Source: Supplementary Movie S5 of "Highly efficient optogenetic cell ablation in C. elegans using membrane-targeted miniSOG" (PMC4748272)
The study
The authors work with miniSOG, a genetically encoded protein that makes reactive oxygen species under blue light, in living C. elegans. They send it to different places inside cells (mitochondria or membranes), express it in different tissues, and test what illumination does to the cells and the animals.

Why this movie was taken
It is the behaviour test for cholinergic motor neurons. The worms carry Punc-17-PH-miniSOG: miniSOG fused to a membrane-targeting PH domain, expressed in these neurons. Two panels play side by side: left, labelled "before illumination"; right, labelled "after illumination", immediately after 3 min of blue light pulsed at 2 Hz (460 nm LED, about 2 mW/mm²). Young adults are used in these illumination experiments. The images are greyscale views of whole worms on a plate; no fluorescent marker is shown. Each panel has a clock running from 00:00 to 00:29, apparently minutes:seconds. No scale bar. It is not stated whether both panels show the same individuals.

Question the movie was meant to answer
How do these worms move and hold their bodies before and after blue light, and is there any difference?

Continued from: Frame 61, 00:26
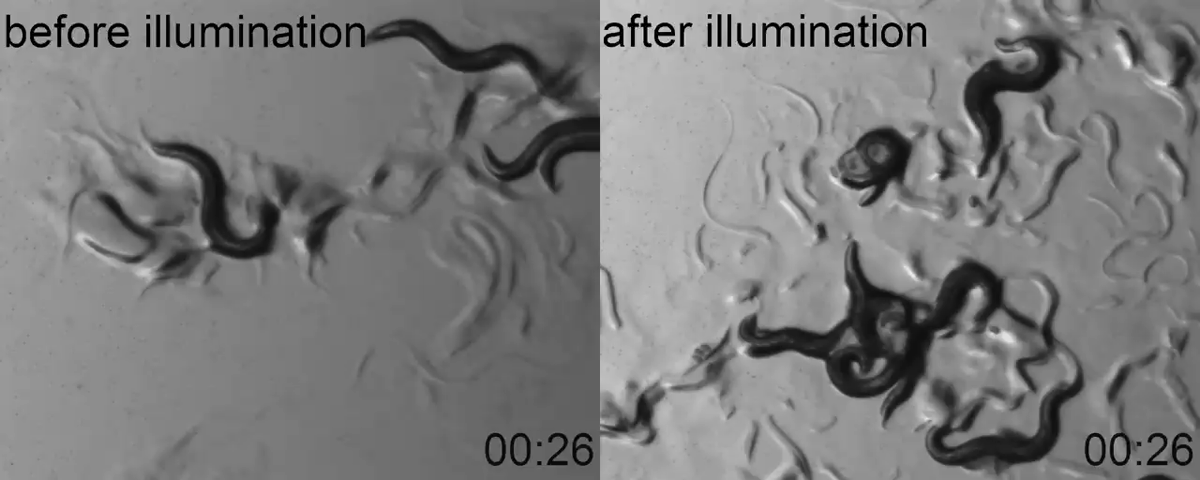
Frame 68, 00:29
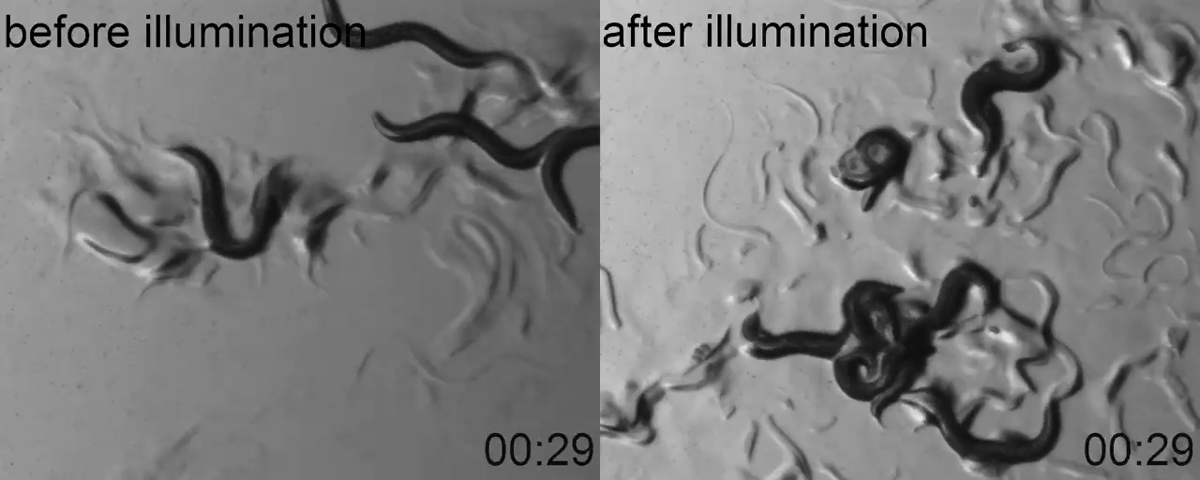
Before illumination, the motor circuit again turns a fresh bend into a run. In about three seconds the worm at the right edge swings its hooked leading end up, over and into a new bend; its body follows through a trough that stays fixed on the agar. Its neighbour withdraws an end, then pushes it out farther, while the uppermost worm advances and leaves an empty groove. The isolated worm slides back through its U-bend and pauses, so pauses alone do not mark impairment.

After illumination, the rightmost worm's run continues: its upper end vacates more groove as the lower end reaches the cluster. In the cluster, the raised tip hooks over and bends down onto its neighbours, so strong one-sided bending recurs, while the small coil stays wound. The spiral worm only retracts and re-extends its tip, and the uppermost barely shifts.

Over the half-minute, contraction survives but coordinated travel becomes sparse, consistent with unevenly impaired cholinergic output. Without an illuminated control lacking miniSOG, this movie alone cannot exclude effects of light or crowding.

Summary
Cholinergic motor neurons excite body-wall muscle and, through GABAergic partners, relax the opposite side (PMC2787625); passing this alternation along the body produces crawling. Before illumination, the circuit turned bends into travel throughout: worms glided apart (00:00–00:01), turned and probably reversed (00:03–00:09), crawled past one another in contact (00:05–00:14) and kept making runs and reversals until 00:29. Pauses were brief.

After illumination, postures were already abnormal at 00:00. One isolated worm closed its loop into a spiral by 00:01 and never uncoiled, moving only its ends and coils, while the uppermost worm opened and re-formed a terminal loop over a nearly stationary midbody. In the cluster, one end stayed in a small tight coil throughout, while other ends rose, hooked and curled over. The lower-left worm crept toward the cluster by about a quarter of a body length. The rightmost worm slid in bouts (about 00:04–00:10, 00:17–00:20 and 00:24–00:29), in all somewhat more than a body length. Muscle therefore still contracted and relaxed, but sequencing along the body became unreliable, probably because miniSOG-generated reactive oxygen species impaired cholinergic output unevenly.

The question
The worms differ clearly. Before light, they hold open, shallow waves with occasional deep turns and travel along their tracks (00:00, 00:05, 00:20, 00:29). After light, most coil, hook or loop and move largely in place; compare the spiral and the uppermost worm at 00:05, 00:12 and 00:29. Over two seconds, the area occupied by the worms changes by about 30% before light and 14% after. They are uncoordinated rather than fully paralysed, and the rightmost worm still travels (00:09, 00:20, 00:29).

The movie answers the behavioural question clearly for these few animals, but the cause only partly. It has no illuminated control lacking miniSOG, crowding differs, and the individuals may not be the same. In the paper's Movie S1, worms with miniSOG not targeted to membranes, expressed from the epidermal col-19 promoter, crawl equally well after light (about 41% before and after), which argues against light alone, although its dose is not stated. In Movie S7, with PH-miniSOG in muscle, worms lie almost motionless after light (about 3%), so this uncoordinated movement is a milder and different defect. The movie cannot show neuronal death, synaptic failure or permanence.

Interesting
First, coils persist (the spiral, 00:01–00:29; the small cluster coil, 00:00–00:29). The unc-17 mutant e245, with a defective acetylcholine transporter, also coils strongly and hardly moves (PMC8664489), so weakened release is plausible, but my confidence is low to moderate. Aldicarb sensitivity and recordings of muscle synaptic currents could separate too little release from too much.

Second, the uppermost worm moves one end while its midbody stays put. Head and body circuits may differ in vulnerability, or waves may fail to spread along the body. The command interneurons that set direction are also cholinergic and express unc-17 (PMC4769160), so damage may reach beyond motor neurons. That the end moves is clear; the explanation is a guess, since I cannot identify the head. Higher-magnification tracking with calcium imaging, and illumination restricted to head or body, would test it.

Third, impairment varies: the rightmost worm runs while the spiral worm never uncoils. Differences in miniSOG level, light dose or recovery could explain this, and entanglement may contribute in the cluster. I am confident of the variation, not its cause. Isolated worms could be followed for hours, with miniSOG level and light dose measured in each.

